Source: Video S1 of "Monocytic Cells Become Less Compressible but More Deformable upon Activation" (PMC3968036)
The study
The authors measure the elastic properties of single monocytic cells (human promyelocytic leukemia HL60 cells, differentiated towards the monocytic lineage with sodium butyrate) by pushing each cell into a tapered glass microcapillary with a known fluid pressure and imaging its shape and volume. They compare untreated cells with cells treated with lipopolysaccharide or cytochalasin-D.

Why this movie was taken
It is a control for the method. The calculation of the elastic moduli is simplest if friction between cell and glass can be ignored. Here a flat, non-tapered glass capillary, 4 µm wide, was used instead of the tapered one. In the main experiments the capillary and tubing were coated with 2% BSA to limit friction and adhesion, and pressure started at 10 Pa. Single-panel transmitted-light view, no fluorescent marker. The treatment of the cell, the temperature, the pressure at each moment, the frame interval and a scale bar are not given. The central "wondershare" text is a video software watermark.

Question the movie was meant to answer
How does a cell inside a straight capillary respond to applied pressure, and does wall friction matter?

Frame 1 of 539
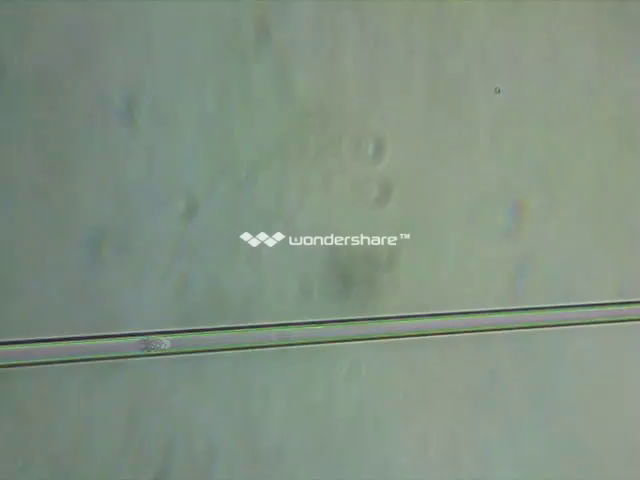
The system is a single HL60-derived monocytic cell confined in a narrow glass bore, where it acts as a soft, deformable plug. In such cells, the actin cortex beneath a folded plasma membrane provides much of the resistance to shape change, while the cytoplasm and the relatively large nucleus resist further squeezing. Blood leukocytes rely on this deformability to pass through capillaries narrower than themselves.

Pressure behind the cell pushes it forward. In a tapered capillary, the cell advances until wall stress balances that push, so its shape and position report its elasticity. A straight bore removes the wedging, leaving mainly friction, adhesion and fluid drag to oppose movement. If the cell slides under a small pressure, friction must be low; if it sticks and deforms first, friction matters.

Here the cell sits alone in the bore, somewhat longer along the axis than across it, as expected for a normally round cell squeezed by the walls. Its grainy texture, seen without a label, probably comes from granules, other organelles and surface folds; the nucleus cannot be distinguished. The bore looks clear on both sides. One frame cannot show whether the cell is already moving, or whether pressure is on.

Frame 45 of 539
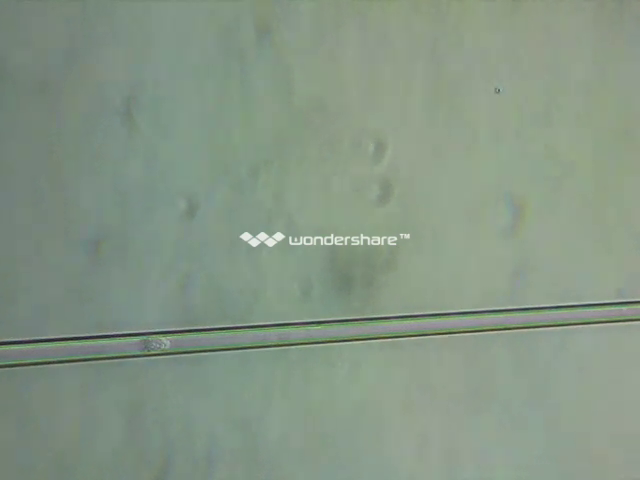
The cell is at rest in the bore: its position and length along the axis stay the same throughout, so the forces on it balance. Either there is almost no pressure difference across it yet, or a small push is being held by contact with the wall. The frames cannot separate these, because the pressure is not given, so this stillness is not yet evidence for friction. It does provide a baseline for any later movement.

The cell also shows no visible blebbing, protrusion or crawling. In other work, confined leukocytes can polarise and migrate along channels by actin flow, but nothing here suggests that; the frame interval is unknown, so slow activity could be missed. Its steady outline suggests that the cortex and cytoplasm have probably already relaxed to the shape set by the walls, with no measurable creep over this interval.

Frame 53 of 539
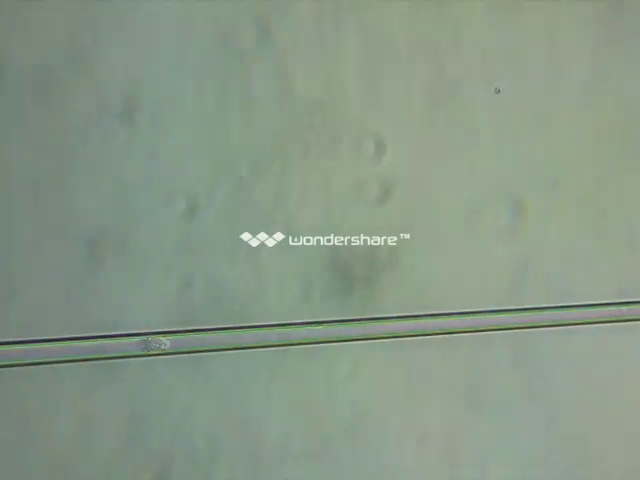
The cell remains at rest, in force balance with the fluid and the glass: neither its place in the bore nor its length along the axis changes, and neither end bulges or flattens. This slightly extends the baseline. A rising push held by wall adhesion might be expected to shift or distort the free ends of so soft a cell before it slipped, and no such strain is visible. That fits little or no net pressure across the cell, but a small load carried by friction, or a deformation too small to resolve here, would look the same.

The granular interior varies only as much as the image noise does, so it gives no evidence of cytoplasmic flow or active cortical contraction. Friction still cannot be judged until the cell moves or visibly deforms.

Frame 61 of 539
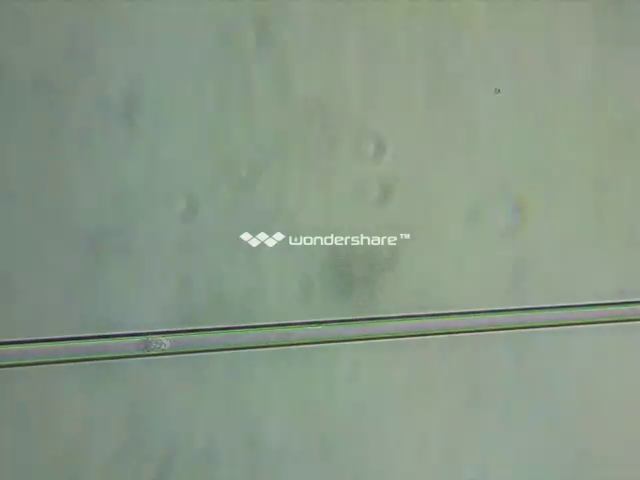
The cell stays at rest, still held in force balance: its place in the bore, its length along the axis and the shape of its two ends are the same as before. The cortex and cytoplasm therefore show no resolvable creep under whatever load they carry, and there is no sign of blebbing or crawling.

This only lengthens the resting baseline. A cell with no net pressure across it and a cell pinned by a weak wall contact would still look alike, so the frames neither support nor weaken a role for friction. The useful test remains what comes first when the balance breaks: sliding as an intact plug, or distortion of the ends while the sides stay fixed.

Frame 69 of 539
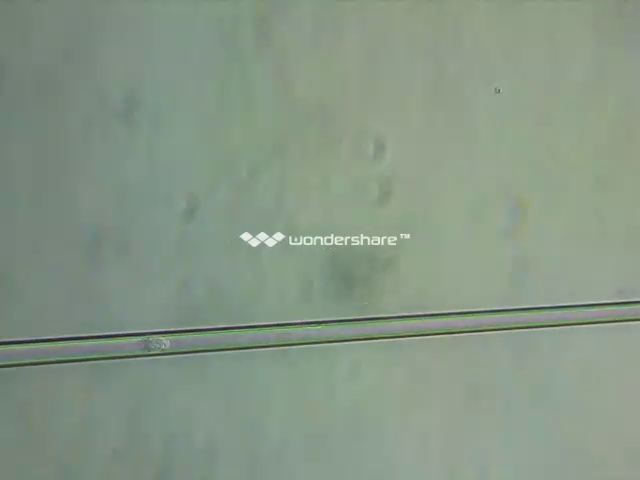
The cell remains a resting plug in force balance: it has not moved along the bore, lengthened, or changed the shape of either end, and its grainy interior varies only within image noise. Neither pressure-driven sliding nor active crawling or blebbing has begun at a scale these frames can resolve.

The continued stillness makes steady creep less likely, since a soft cortex and cytoplasm under a sustained, sizeable load would probably keep yielding slowly, although the unknown frame interval limits how far this goes. It still cannot tell an unloaded cell from one whose small load is carried by wall contact, so the question of friction stays open.

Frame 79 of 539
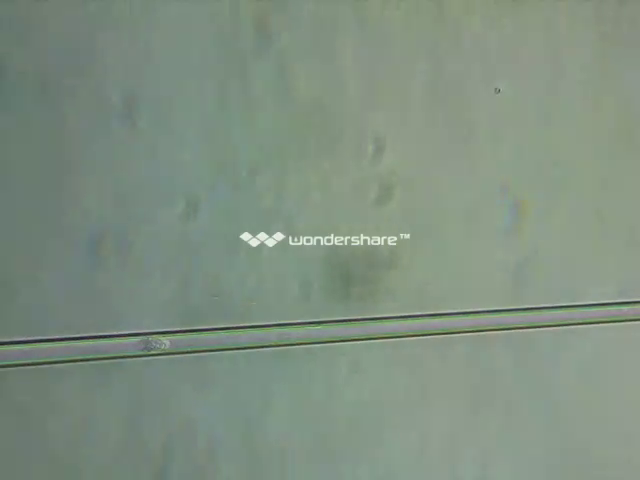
The cell is still at rest as a plug in the bore, its forces balanced. Its place along the axis, its length and its granular interior differ only by the flicker between neighbouring frames. A slight apparent extension of the end nearer the cell-side edge of view is no larger than that flicker, so I do not read it as a protrusion or the start of creep.

The cortex and cytoplasm therefore still hold the shape imposed by the glass, with no resolvable sliding, blebbing or crawling. This extends the baseline without changing its meaning: the cell may be unloaded, or wall contact may be carrying a small push, and friction cannot be judged until something moves.

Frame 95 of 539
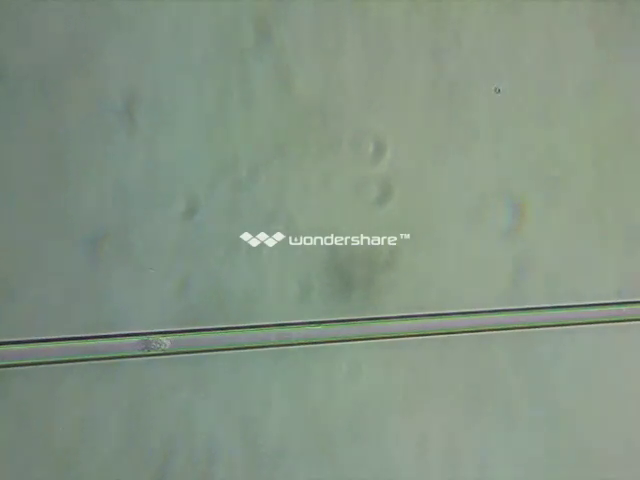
The cell did not visibly change: it is still a stationary plug in force balance with the fluid and the glass, holding the same place in the bore and the same length along its axis. The curved contours at its end toward the longer visible stretch of bore also persist. They probably mark a rounded free cap or surface folds, although refraction at the glass could contribute. That end neither bulges nor flattens, so the cortex shows no resolvable strain, and small changes in the granular texture are only flicker.

The resting baseline is therefore longer, but friction remains untested. An unloaded cell and one whose small load is carried by wall contact would still look the same without a pressure reading.

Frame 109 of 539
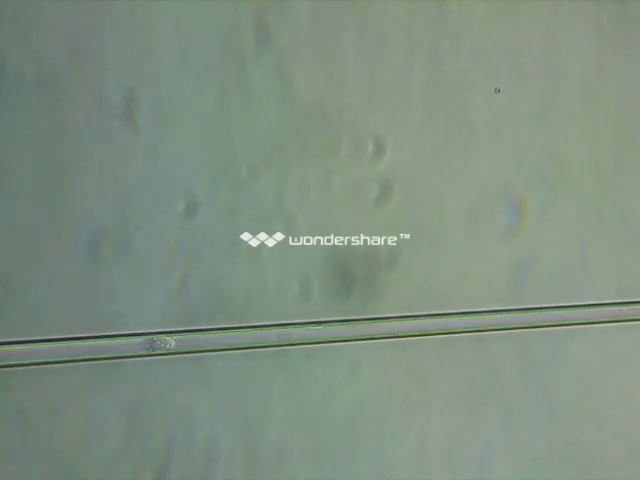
The cell has begun to slide along the bore as an intact plug, toward the longer visible stretch of capillary. It leaves its resting place at about frame 98, gathers pace over the next ten frames or so, and is about a sixth of its length away by the end of the interval, while the glass and background stay fixed. Both ends advance at the same rate, and neither bulges or stretches.

Force balance at rest has therefore given way to sliding, probably because a small fluid pressure now exceeds what the wall contact can hold. The lack of visible strain beforehand suggests that static adhesion is weak compared with the cell's stiffness, the first evidence here for low friction. The smooth pick-up, without a sudden jump, fits a push that rises gradually or a contact that yields gradually, and not the snap expected when strong bonds break. Active crawling is not excluded, though no leading protrusion is visible.

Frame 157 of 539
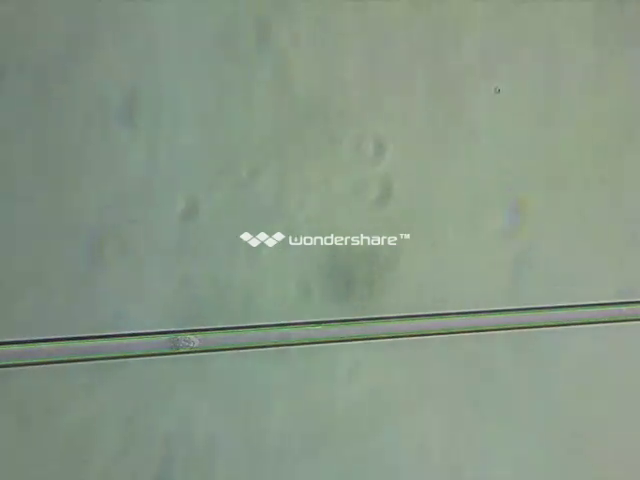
The cell now slides steadily along the straight bore as an intact plug, covering a little under one cell length in the same direction as before. It advances by similar small steps, perhaps slightly larger at the end, without a visible pause, jump or reversal. At this scale inertia is negligible, so the nearly constant pace implies that the fluid push is balanced by drag, probably from a thin lubricating film plus any weak sliding contact.

Strong adhesion would more likely produce stick-slip, a trailing tail or stretching while attached parts hold back. Instead, both ends advance together and the cell keeps its length and rounded leading cap, so its cortex carries little extra strain. This strengthens the case for low friction, although the pressure is unknown.

Crawling looks less likely: no protrusion or polarised shape appears, and if playback is near real time, this pace would far exceed typical leukocyte migration.

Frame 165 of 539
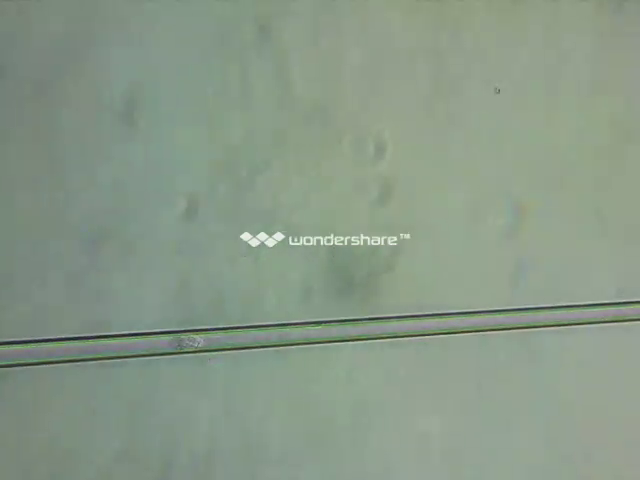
The cell keeps sliding along the straight bore as an intact plug, advancing by about another sixth of its length in the same direction. Its pace is close to that of the preceding stretch, with no resolvable stop, jump or recoil, so the fluid push and the drag on the cell probably remain nearly balanced.

The trailing end keeps up with the leading cap and the cell neither lengthens nor draws out a tail. Its cortex therefore shows no sign of being held back by discrete adhesions along the wall, which supports low friction over a little more of the glass. An even, weak sliding friction would look much the same as drag from a thin fluid film, and without the pressure its size cannot be worked out.

Single frames are noisy, but over successive frames the granules and curved contours keep their places relative to the two ends and to both walls. The cell's contents therefore ride forward together, without tumbling, and show no resolvable circulation. The membrane itself could still slip or circulate around them, because it carries no landmark.

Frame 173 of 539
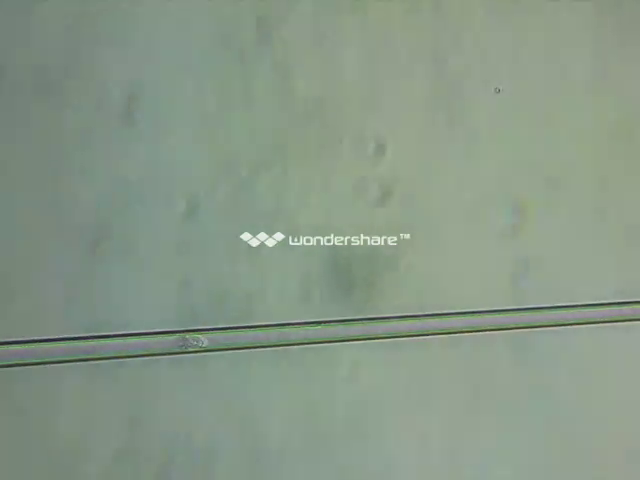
The cell is still sliding as an intact plug, advancing about another seventh of its length in the same direction, so the fluid push still slightly outweighs whatever holds it at rest. The pace is similar to, or a little slower than, the stretch before. The gain looks uneven from frame to frame, with a brief apparent lull in the middle, but the illumination flickers strongly here and the lull is no larger than the error it causes. I would not call it stick-slip, although weak, brief contacts between membrane and glass could hide below that limit.

The trailing end follows the leading cap and the cell does not measurably lengthen, as expected if resistance is spread along its sides and too weak to strain the cortex. The nested curved contours near the leading end travel with the cell, which supports reading them as surface folds, a rounded cap or an internal body, not as a fixed feature of the glass.

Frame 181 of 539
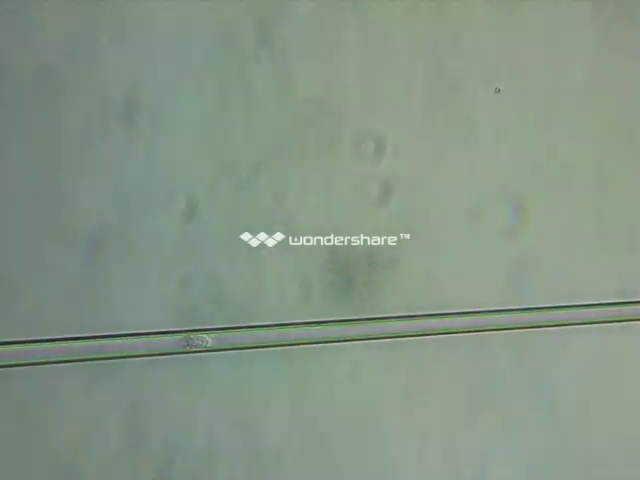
The cell keeps sliding through the straight bore as an intact plug, gaining roughly another sixth of its length in the same direction. The fluid push and the resistance along its sides therefore remain close to balance. The advance is gradual, with unevenness between neighbouring frames no larger than flicker. The possible slowing in the previous stretch did not develop into a stop, which weakens the case for patchy sticking, though brief, weak contacts could still escape notice.

The trailing end again keeps pace with the leading cap, and the cell neither lengthens nor shortens measurably. Its cortex can thus carry the driving load without further visible strain, as expected when the glass offers no wedge and only weak resistance. This adds more wall length to the evidence for low friction. It does not show whether the cell rides on a fluid film or on a BSA-coated surface, since the coating of this capillary is not stated.

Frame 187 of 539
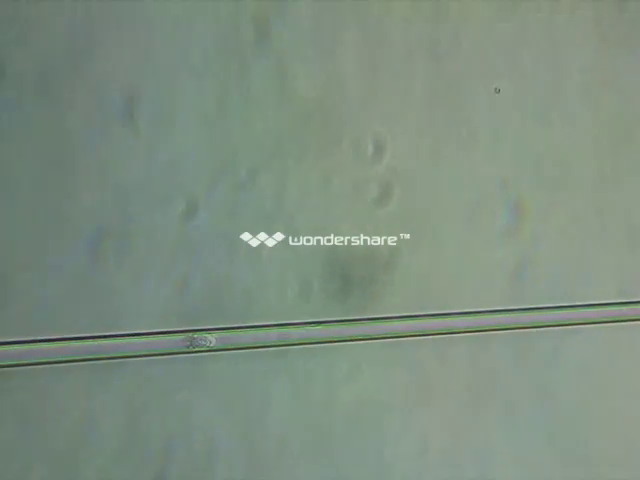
The cell keeps sliding through the straight bore as an intact plug, gaining about a tenth of its length in the same direction over a slightly shorter interval than before. Its pace is therefore essentially the same, so the fluid push and the resistance along its sides probably remain nearly balanced.

Both ends advance together and the cell keeps its length, with no drawn-out tail, so its cortex still shows no sign of being held back by wall adhesions. The curved contours near the leading end and the granules behind them again travel with the cell in the same arrangement, so its contents neither roll nor visibly stir as it slides.

This modestly extends the evidence for low friction. Without the pressure, a gentle push against weak drag cannot be told from a larger push against more evenly spread drag, but any such load is too small to strain the cell visibly.

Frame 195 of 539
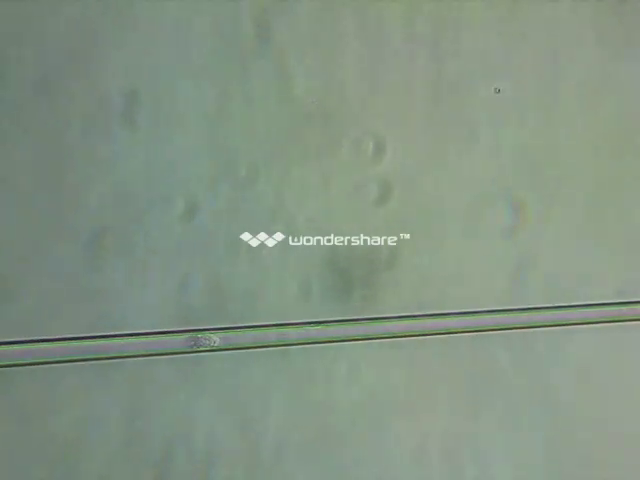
The cell keeps sliding along the straight bore as an intact plug, gaining about an eighth of its length in the same direction, so the fluid push and the resistance along its sides still nearly balance. The gain builds gradually, without a resolvable stop or jump. The pace resembles that of the last stretch and may be slightly below the earlier ones, but that difference is too small to show a falling push or growing adhesion.

The cell has now travelled roughly one and a half cell lengths or more since it began to move, and its trailing end still keeps up with the leading cap. If membrane contacts with the glass were strengthening as it went, a clear slowdown or a stretched rear would be expected, and neither appears. This supports weak resistance that does not build up along the path, unlike the wedging expected in a taper. The size of the friction still cannot be worked out without the pressure.

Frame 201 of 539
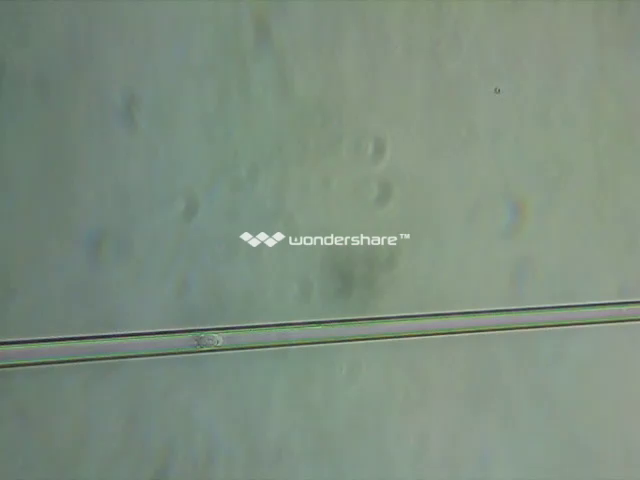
The cell keeps sliding along the straight bore as an intact plug, gaining roughly a seventh of its length in the same direction, with fluid push and wall resistance still close to balance. The advance accumulates in small steps without a resolvable stop or recoil. Its pace is similar to, or slightly above, the last two stretches, so the hint of slowing there did not develop, and neither growing adhesion nor a falling push is needed to explain it.

Both ends move together and the cell's length holds within flicker, so its cortex still shows no added strain from contacts holding back the rear. The curved contours in its leading half look more like a closed, rounded outline now. That could be the border of the nucleus or a large organelle rather than surface folds, but the image sharpness also varies between frames, so it is not evidence of rolling or internal rearrangement.

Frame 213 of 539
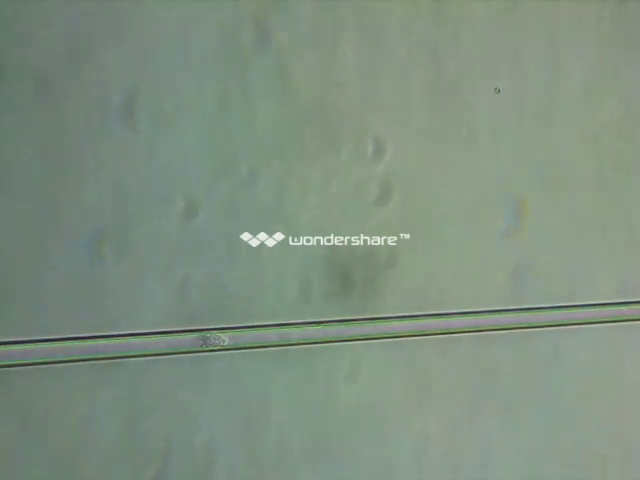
The cell keeps sliding through the straight bore as an intact plug, gaining about a sixth to a fifth of its length in the same direction over an interval twice as long as the last. Its average pace is therefore somewhat lower than in that stretch, though close to the slower ones before it. The gain accumulates gradually, with no resolvable stop or recoil. A slightly weaker push or slightly greater drag could account for the difference, but so could measurement error on such small steps.

Both ends still advance together and the rear is not drawn out, so even if resistance has risen a little, it does not visibly strain the cortex. This keeps low friction the better reading.

The closed outline in the leading half looks broken in single frames, but over successive frames it keeps its rounded shape and its place in the cell. It is therefore probably a real internal body, and its size, most of the bore's width, would suit the nucleus, though without a nuclear label that remains a guess.

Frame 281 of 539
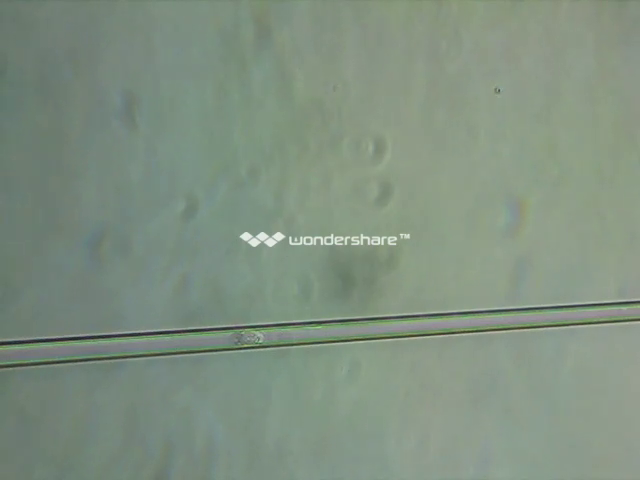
The cell keeps sliding through the bore as an intact plug, covering a little over one more cell length in the same direction without a stop or recoil. The slight slowing seen at frame 213 lasts until about frame 240, at roughly a tenth below the usual pace, and then the cell recovers. Drag or push therefore probably varied briefly, unless frames were captured unevenly, and nothing accumulated.

The cell has now travelled about three of its own lengths, and it has become slightly longer, by about a twentieth. The capillary's outline is a few per cent narrower here than where the cell rested. If the bore narrows with it, the soft cell is probably being squeezed slightly sideways and extending along the axis. Stretching by adhesions holding back the rear is less likely, since no thin tail forms and the rear moves as fast as the front.

The contours in the leading half and the granules behind them keep their order, so the cell's contents slip forward past the glass without tumbling.

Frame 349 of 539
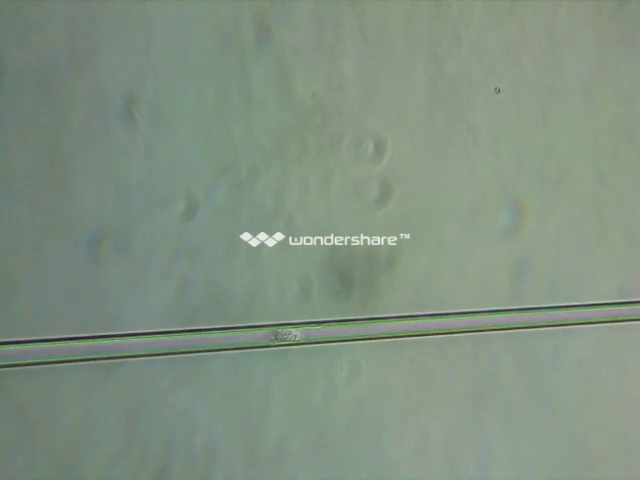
The cell keeps sliding as an intact plug, covering about one and a quarter of its own lengths in nearly equal steps. Its pace matches the preceding stretch, so fluid push and wall drag remain balanced, and the total path now exceeds four cell lengths. The slight extra length it gained earlier persists, and the rear is not drawn out.

In monocytic cells, integrin contacts can strengthen with time when the cell is activated or the surface is adhesive. Here any such bonds are probably few or short-lived, since longer contact brings neither slowing nor a stretched tail. In another device, monocytes from patients stuck to the channel walls so strongly that they were difficult to test (PMC4778142), so easy sliding is not guaranteed for every monocyte. Low friction is supported for this cell, though without the pressure its size remains unknown.

The curved contours in the leading half dim in single frames, but over successive frames they keep their places, and so do the granules near the rear. The contents still ride forward without rolling.

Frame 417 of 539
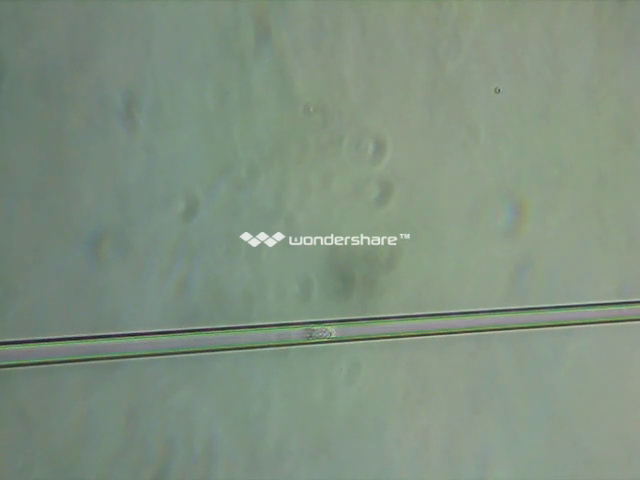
The cell keeps sliding as an intact plug, covering a little over one more cell length in nearly even steps, for a total of more than five. Its pace is about that of the preceding stretch, perhaps marginally lower, so fluid push and wall drag still roughly balance. Its rear keeps up, and the cell is now some 5–10% longer than at rest while the capillary's outline around it is about 6% narrower. The cortex and contents therefore probably yield gently to a slightly narrower bore, which a strictly straight bore would not demand.

Friction depends partly on how hard the squeezed cell presses outward on the glass. This cell is only about twice as long as it is wide, so when round it would probably be less than half again as wide as the bore, although refraction makes its width uncertain. Wall pressure from its cortex and contents may therefore be modest, and easy sliding here need not extend to tightly wedged cells.

The curved contours are clear again in the same places, as expected if only image sharpness had varied and the contents had kept their arrangement.

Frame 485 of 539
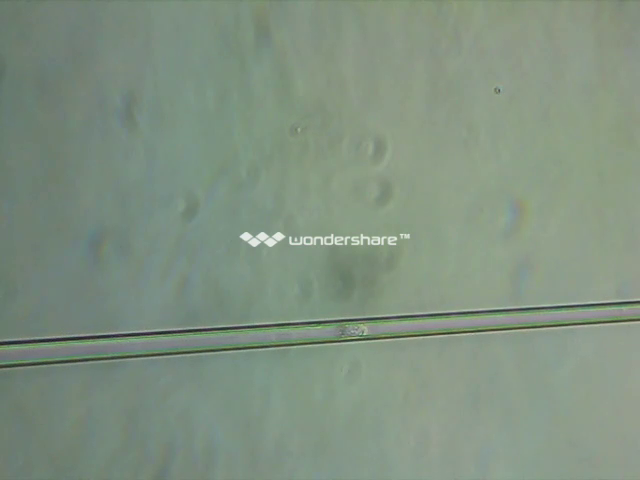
The cell is still sliding as an intact plug, covering about one more cell length for a total of more than six, but its pace has dropped by about a tenth. The front and rear slow alike, without a stop, so resistance has probably risen a little or the push has fallen. A particle outside the capillary drifts slowly in a different direction while the glass stays fixed, so the cell is not merely sharing a drift of the whole field.

The capillary's outline narrows by about 7% between the cell's resting place and here, so the bore may not have a constant width. A steady flow would carry a plug faster into a narrower bore; slowing fits increased squeezing and drag better, although a falling pressure or uneven frame timing could look the same. The cell has lengthened slightly, as expected if it gives way sideways, but its volume cannot be judged from length alone.

Its size sharpens my caveat about wall pressure. At 4 µm across and about twice as long, its volume would match a sphere of roughly 5–6 µm, whereas HL60 cells are typically about 10–12 µm. The cell may be unusually small or a fragment, or the true bore may be wider, so low friction here may not apply to tightly squeezed cells.

